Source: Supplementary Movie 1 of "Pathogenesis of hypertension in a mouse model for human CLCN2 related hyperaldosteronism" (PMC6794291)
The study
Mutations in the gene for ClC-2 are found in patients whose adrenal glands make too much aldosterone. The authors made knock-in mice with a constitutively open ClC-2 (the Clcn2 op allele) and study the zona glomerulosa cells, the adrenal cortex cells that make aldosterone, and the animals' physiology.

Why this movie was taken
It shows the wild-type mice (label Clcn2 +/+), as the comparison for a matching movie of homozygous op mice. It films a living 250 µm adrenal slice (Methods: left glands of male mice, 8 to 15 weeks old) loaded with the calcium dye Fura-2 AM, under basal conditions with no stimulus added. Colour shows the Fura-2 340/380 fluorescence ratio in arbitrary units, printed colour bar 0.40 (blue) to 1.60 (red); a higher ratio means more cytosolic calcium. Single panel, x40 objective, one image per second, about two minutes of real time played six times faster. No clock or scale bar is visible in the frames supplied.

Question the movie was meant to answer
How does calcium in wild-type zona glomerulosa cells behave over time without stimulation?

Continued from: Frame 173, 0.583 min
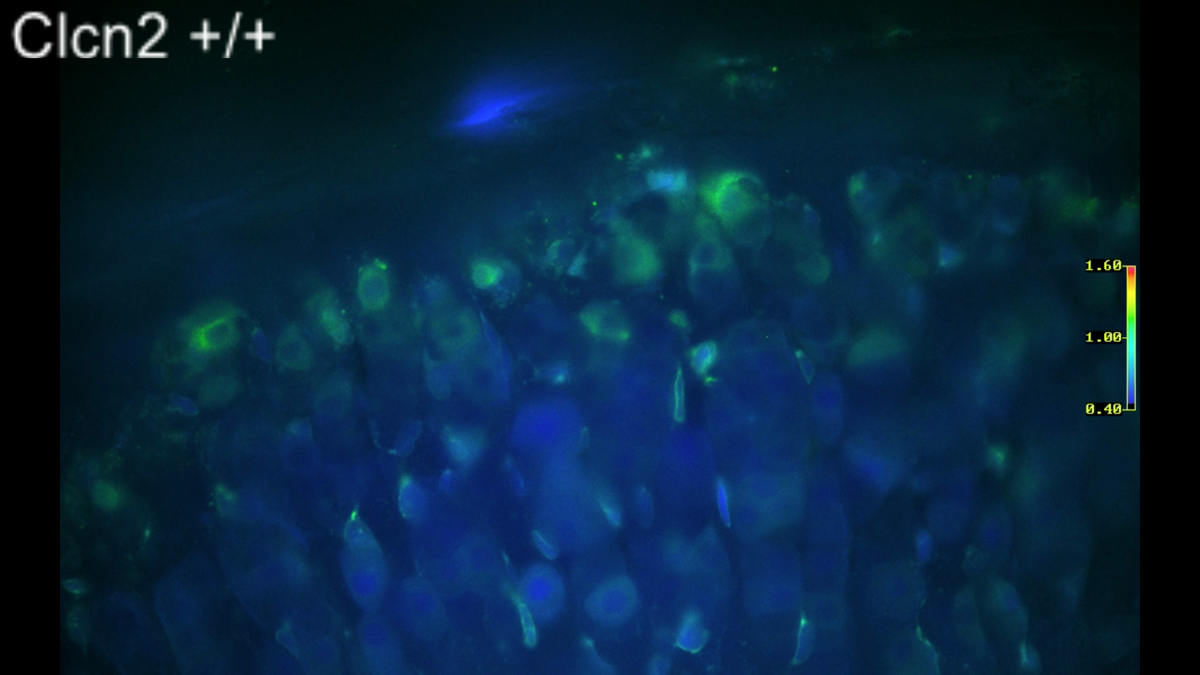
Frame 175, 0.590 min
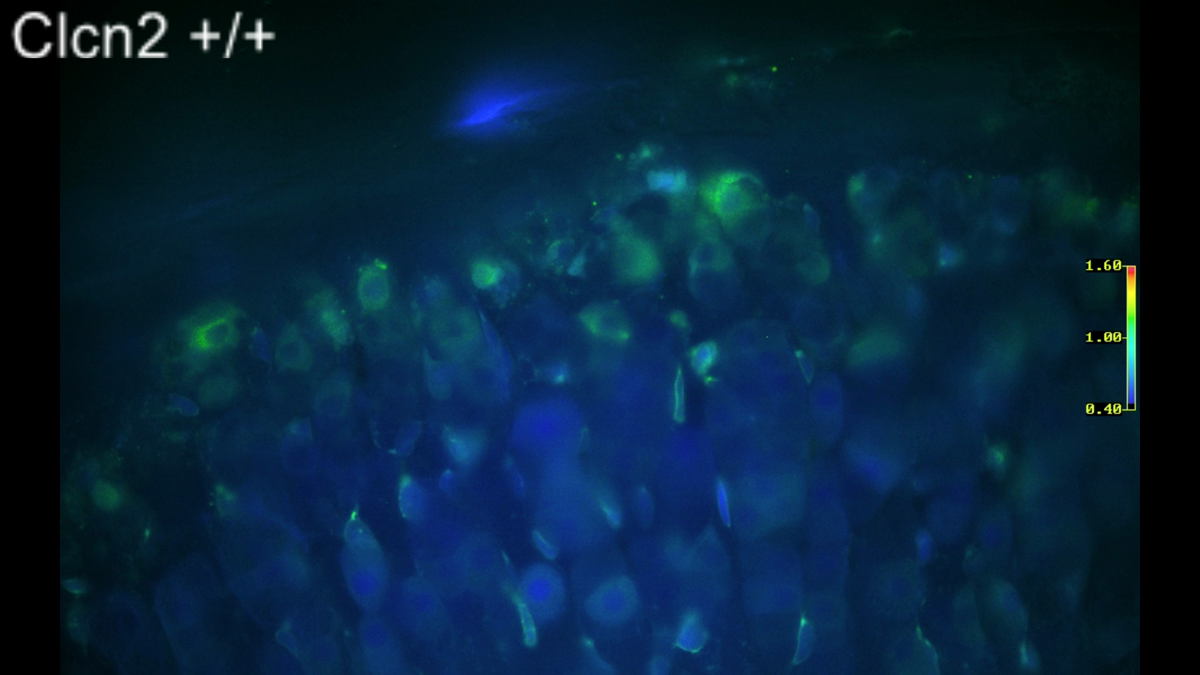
The glomerulosa cells stay at basal calcium across less than half a second, from one image to the next. No cell beneath the capsule changes its Fura-2 ratio beyond flicker, and the cells with higher ratios do not pass a rise to low neighbours. The faint shading shifts lie mainly among the inner cells and upper cords rather than in the glomerulosa clusters, so they look like noise rather than calcium release or entry.

One step between images would reveal the upstroke of a spike at this moment, and none is seen, but it says nothing about rare bursts. The steady ratios still fit calcium removal matching a small resting entry, with potassium conductance probably holding the membrane negative despite any current through normally gated ClC-2.

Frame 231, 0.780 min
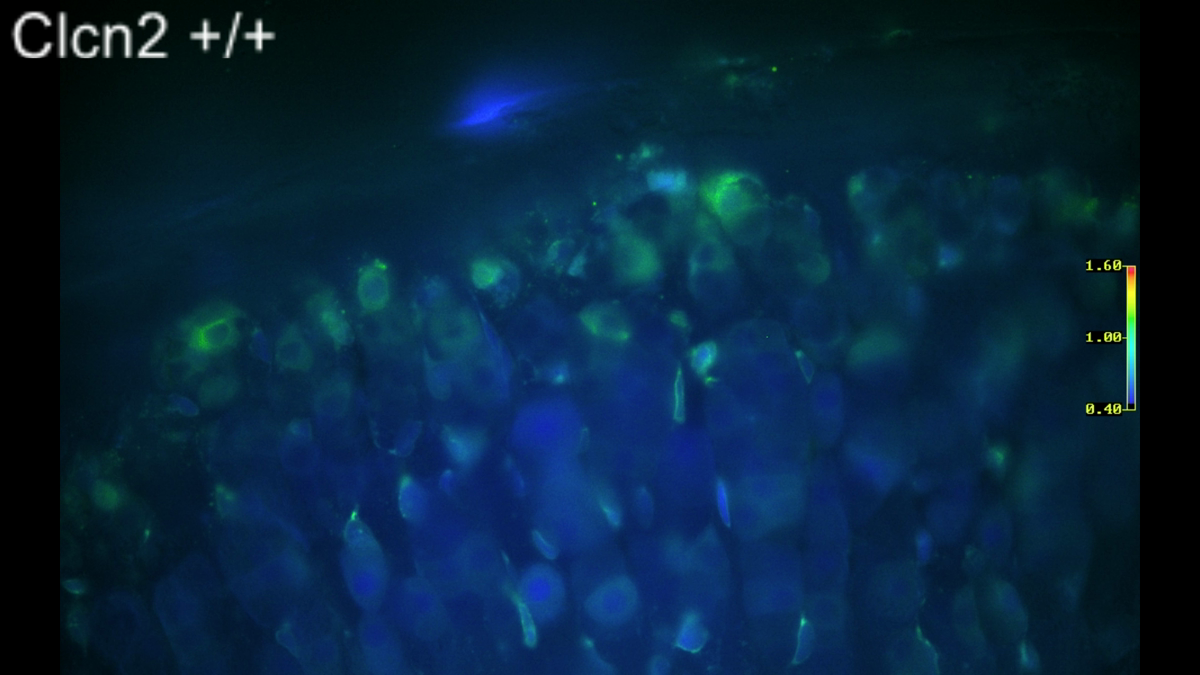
The glomerulosa cells fire no spike through about eleven more seconds. Beneath the capsule no low cell rises to join the higher-ratio ones, and the rimmed cells, inner cells and slender stromal profiles hold their Fura-2 ratios. One soft-edged glomerulosa cell and a patch beside it, toward the capsule, drift slowly down together, from about 0.92 to 0.90. Spikes lasting a second or more should have shown, so most wild-type cells probably keep a small resting calcium entry matched by extrusion and uptake into stores.

The slow fall is the opposite of a calcium overload, and the unchanged rimmed cells argue against general bleaching. Calcium may be easing back in that small group, or a damaged cell may be losing dye so that its signal blends with the background. Otherwise the differences between cells look more like stable cell properties, dye handling or old injury than phases of an oscillation.

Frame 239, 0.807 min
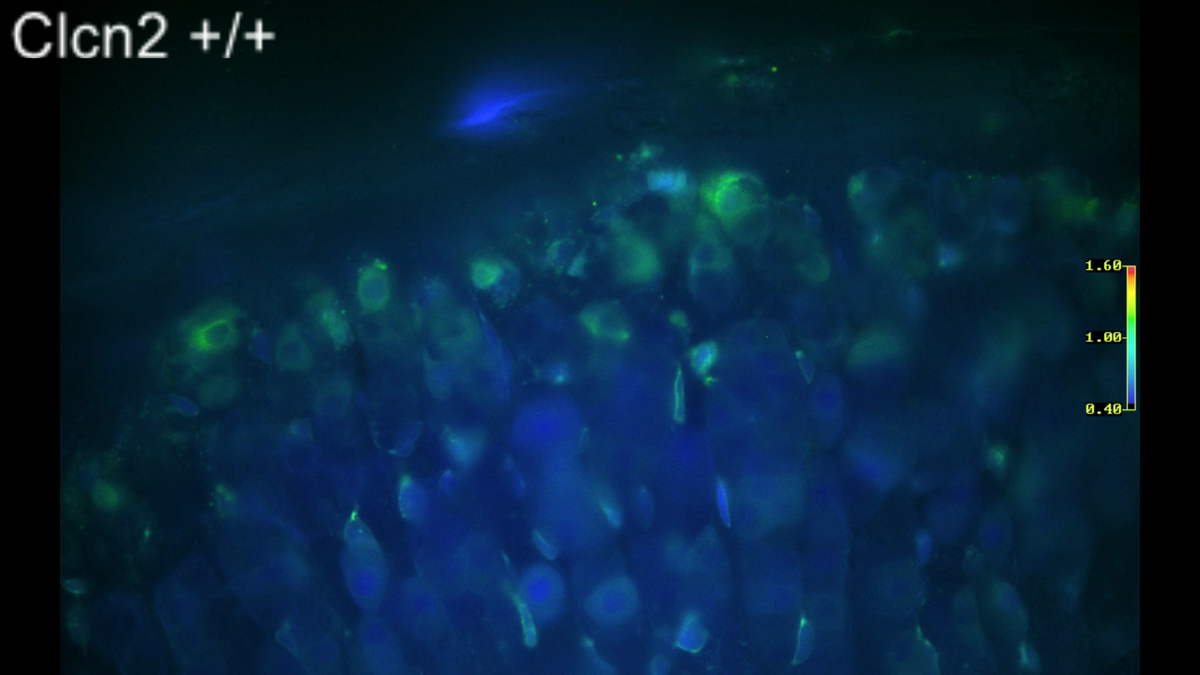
The glomerulosa cells stay at basal calcium over between one and two seconds. No cell beneath the capsule spikes. The cell with the highest Fura-2 ratio keeps a lopsided rim near 1.2 around a nucleus near 0.95, and the cells touching it stay at their own levels. Two new images would show a spike in progress, though a pause between bursts would look the same.

The rim is informative because it neither spreads through the cytoplasm nor fades. Free cytosolic calcium would be expected to even out within seconds, so this fixed pattern probably reflects organelles, trapped dye or autofluorescence at least in part, rather than channel-driven entry. The wild-type picture therefore remains one of quiet resting calcium, with no sign that normally gated ClC-2 is driving repeated depolarisation here.

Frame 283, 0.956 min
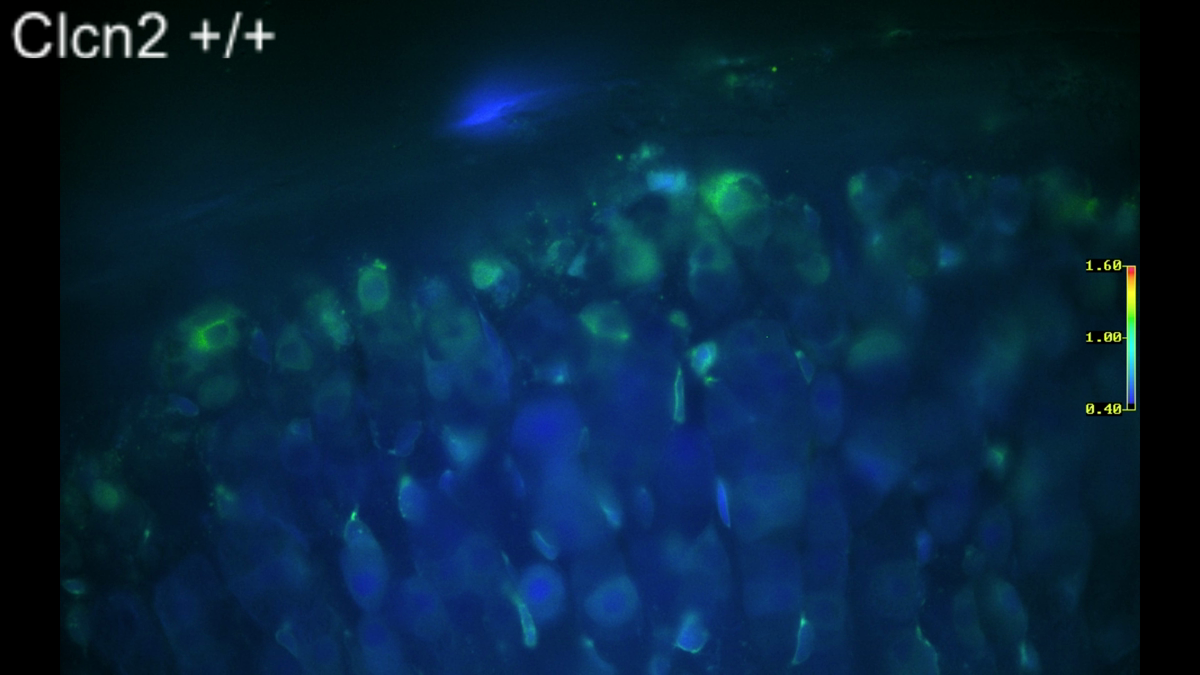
The glomerulosa cells fire no spike over about nine more seconds. No cell under the capsule starts a rise, and the outlying glomerulosa cell with the high-ratio rim keeps its level without reaching its neighbours. The fasciculata cords and slender stromal cells are also unchanged, while the soft-edged subcapsular cell stays on its slow way down.

This continued balance fits small resting entry matched by extrusion and store uptake, probably with potassium conductance outweighing any current through normally gated ClC-2. With about one image per second, only events shorter than that could have been missed.

Hue reports the Fura-2 ratio here, while brightness may partly follow dye loading. Some dim glomerulosa cells may therefore be poorly loaded, and their silence is weaker evidence than that of the well-loaded cells.

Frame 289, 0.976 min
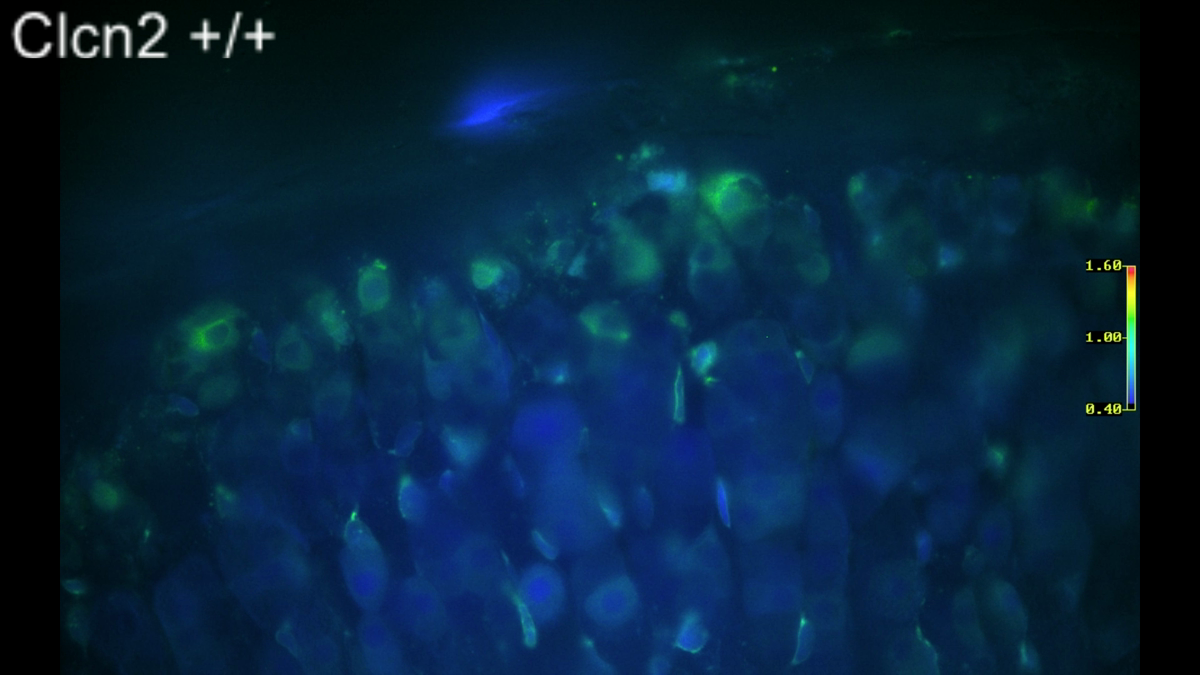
The glomerulosa cells stay at basal calcium over about one second. No cell beneath the capsule starts or ends a rise, and the slight shading shifts among the deeper cells are no larger than flicker. With only one or two new images, the stretch is too brief to bear on bursts.

The lower-ratio nucleus inside a higher-ratio cytoplasm also appears in several resting inner cells, most clearly in rounded cells deep in the cords. This supports the earlier suspicion that the pattern reflects how the compartments read rather than glomerulosa signalling. Steroid-making cells are rich in mitochondria, and their NADPH and NADH are excited better at 340 than at 380 nm, so autofluorescence could raise the cytoplasmic ratio, especially where dye loading is weak. That is a guess, since no unloaded slice is shown.

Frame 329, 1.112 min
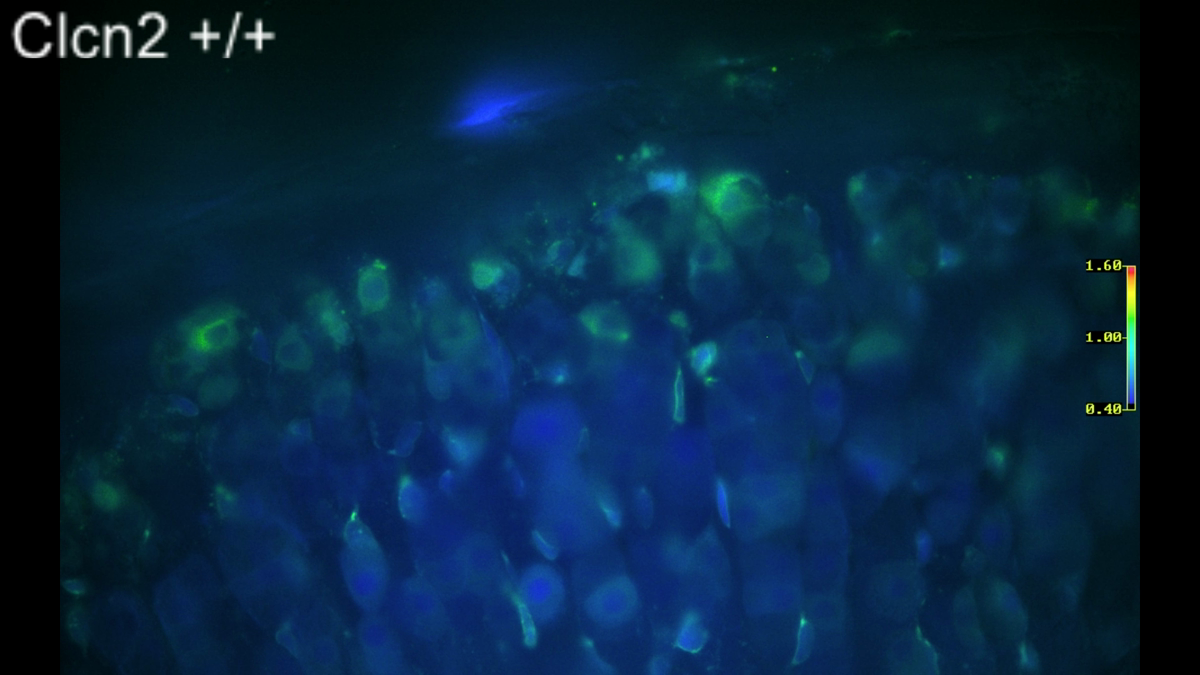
The glomerulosa cells fire no spike over about eight more seconds. No cell beneath the capsule starts a rise, and the faint shading shifts among the deeper cords do not build. One soft-edged cell continues its slow fall, now to a Fura-2 ratio near 0.88, without any neighbour rising as it does so. Sustained activation is again absent, and at about one image per second a spike lasting a second or more should have shown.

What stays fixed is a difference between zones: cells just under the capsule read about 0.7 on average, with a few above 1.0, and deep cord cells about 0.6. The earlier autofluorescence guess is weakened as a sole explanation, because fasciculata cells are also rich in mitochondria yet mostly read low. Glomerulosa cells may keep somewhat higher resting calcium, perhaps through a small steady entry matched by extrusion, but zonal differences in dye loading or background could look the same. Either way, this wild-type slice gives the op comparison a quiet baseline, without itself testing what ClC-2 contributes.

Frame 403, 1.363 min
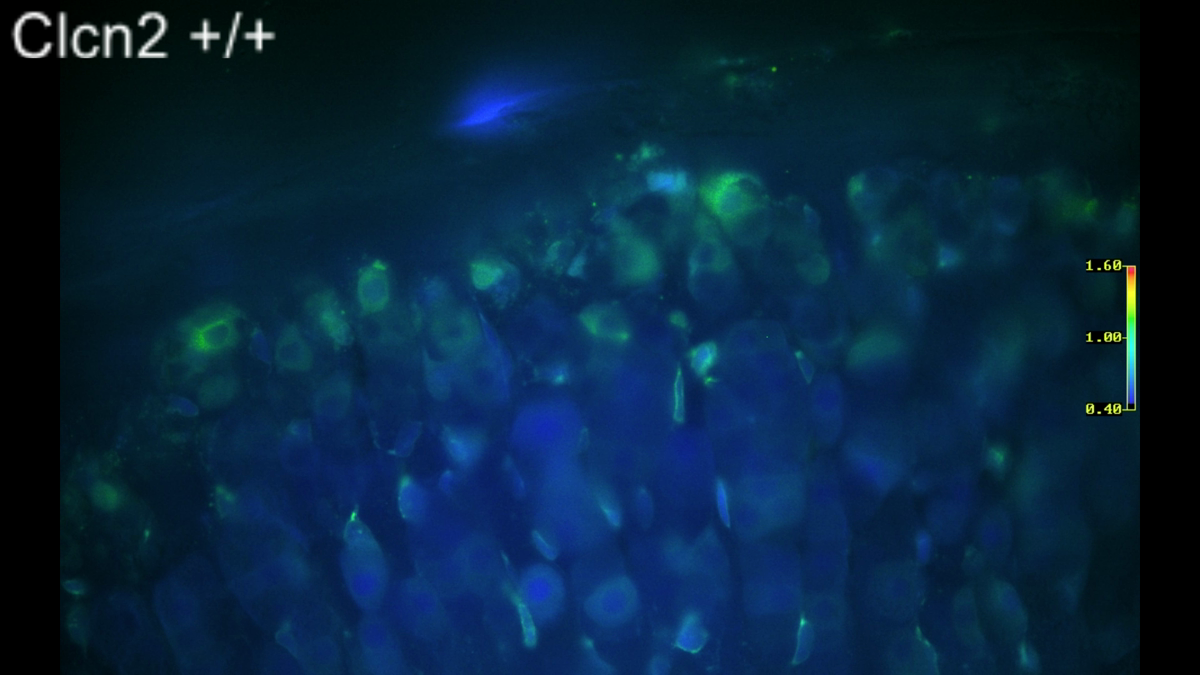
The glomerulosa cells fire no spike through 15 more seconds, and no cell beneath the capsule starts or passes on a rise in Fura-2 ratio. The inner cords and slender stromal cells hold their levels too, with only flicker between moments. The soft-edged subcapsular cell keeps drifting down, from about 0.88 to 0.87. At one image per second, a burst or a single spike lasting a second or more should have shown.

This persistence bears on slice health. Dying cells usually leak dye or overload with calcium, yet most cells here keep both their dye and a low ratio, so their membranes and calcium pumps probably still work. Widespread injury is therefore a weaker explanation for the quiet. A controlled ratio does not show that the glomerulosa cells' voltage-gated channels can still respond, however, because no stimulus is given. The quiet period is now about 80 seconds, which leaves rarer bursts possible.

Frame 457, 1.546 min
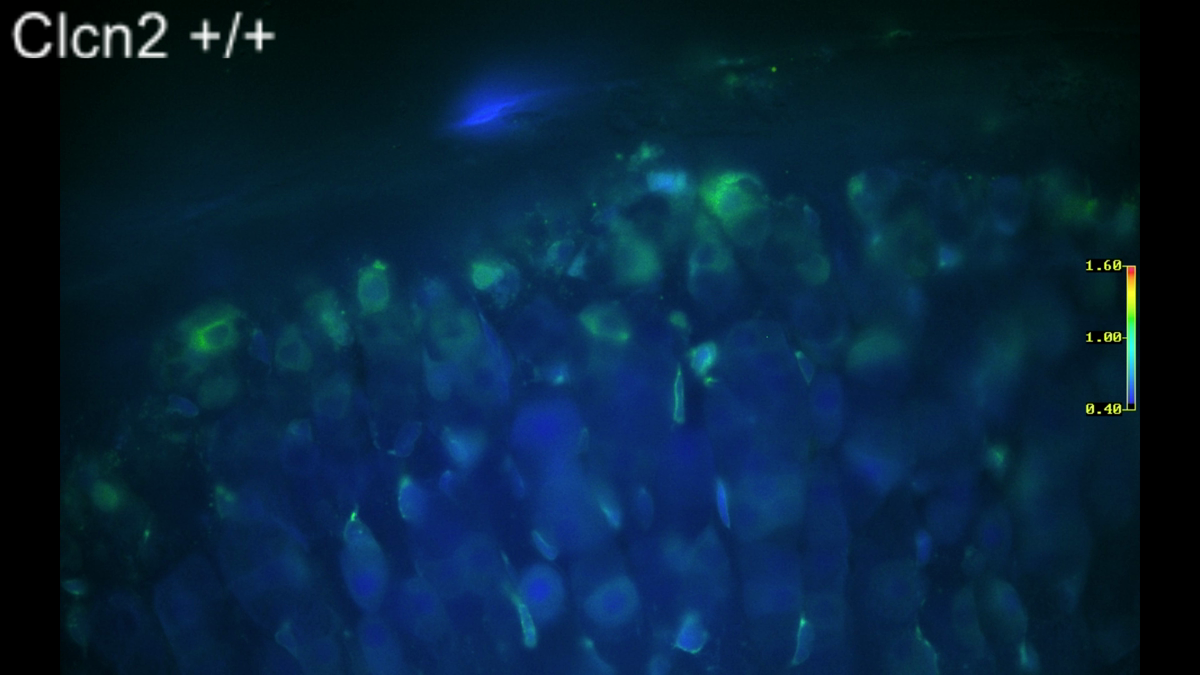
The glomerulosa cells stay without a calcium spike for about 11 more seconds. No cell beneath the capsule starts or passes on a rise in Fura-2 ratio, and the rimmed cells keep the same pattern around their nuclei. The residual differences among the inner cells are only flicker, so they offer no sign of excitable glomerulosa signalling. The soft-edged cell falls a little further, to about 0.86. With one image per second, spikes lasting a second or more should have shown, while shorter ones could be missed.

Resting entry probably still matches extrusion and store uptake in most cells. The slow decline in one of them, without any return toward its starting level, looks more like a cell settling or losing dye than one phase of a fast oscillation.

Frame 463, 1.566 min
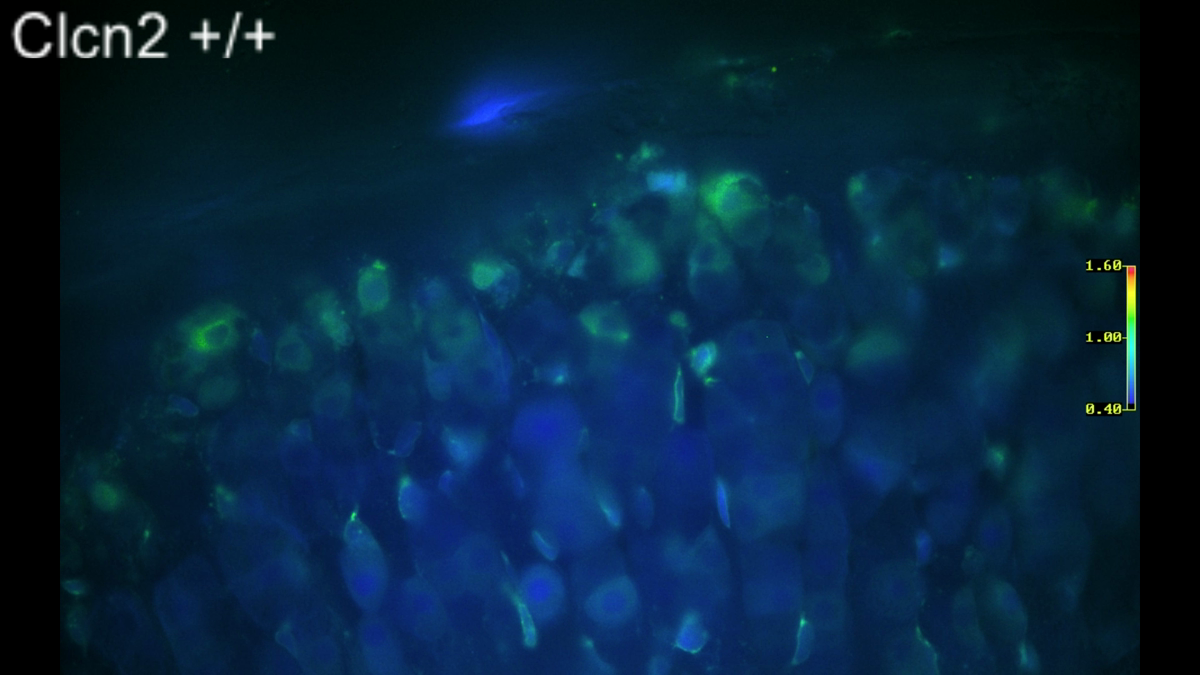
The glomerulosa cells stay at basal calcium. No cell beneath the capsule starts or ends a rise in Fura-2 ratio, and the faint shading shifts among the inner cells are no larger than flicker. The low-ratio cells and the rimmed, higher-ratio ones both keep their levels. This fits small resting calcium entry still matched by removal.

These 1.2 seconds contain only one or two new images, so the interval says little about rare or very brief spikes. In other work on adrenal slices, glomerulosa cells in the same rosette, joined by adherens junctions, tend to burst together when stimulated by angiotensin II (PMC7125102). No cluster here shifts as a group, so there is no sign of coordinated activation at this moment, but without a stimulus the slice cannot show whether that coupling is intact.

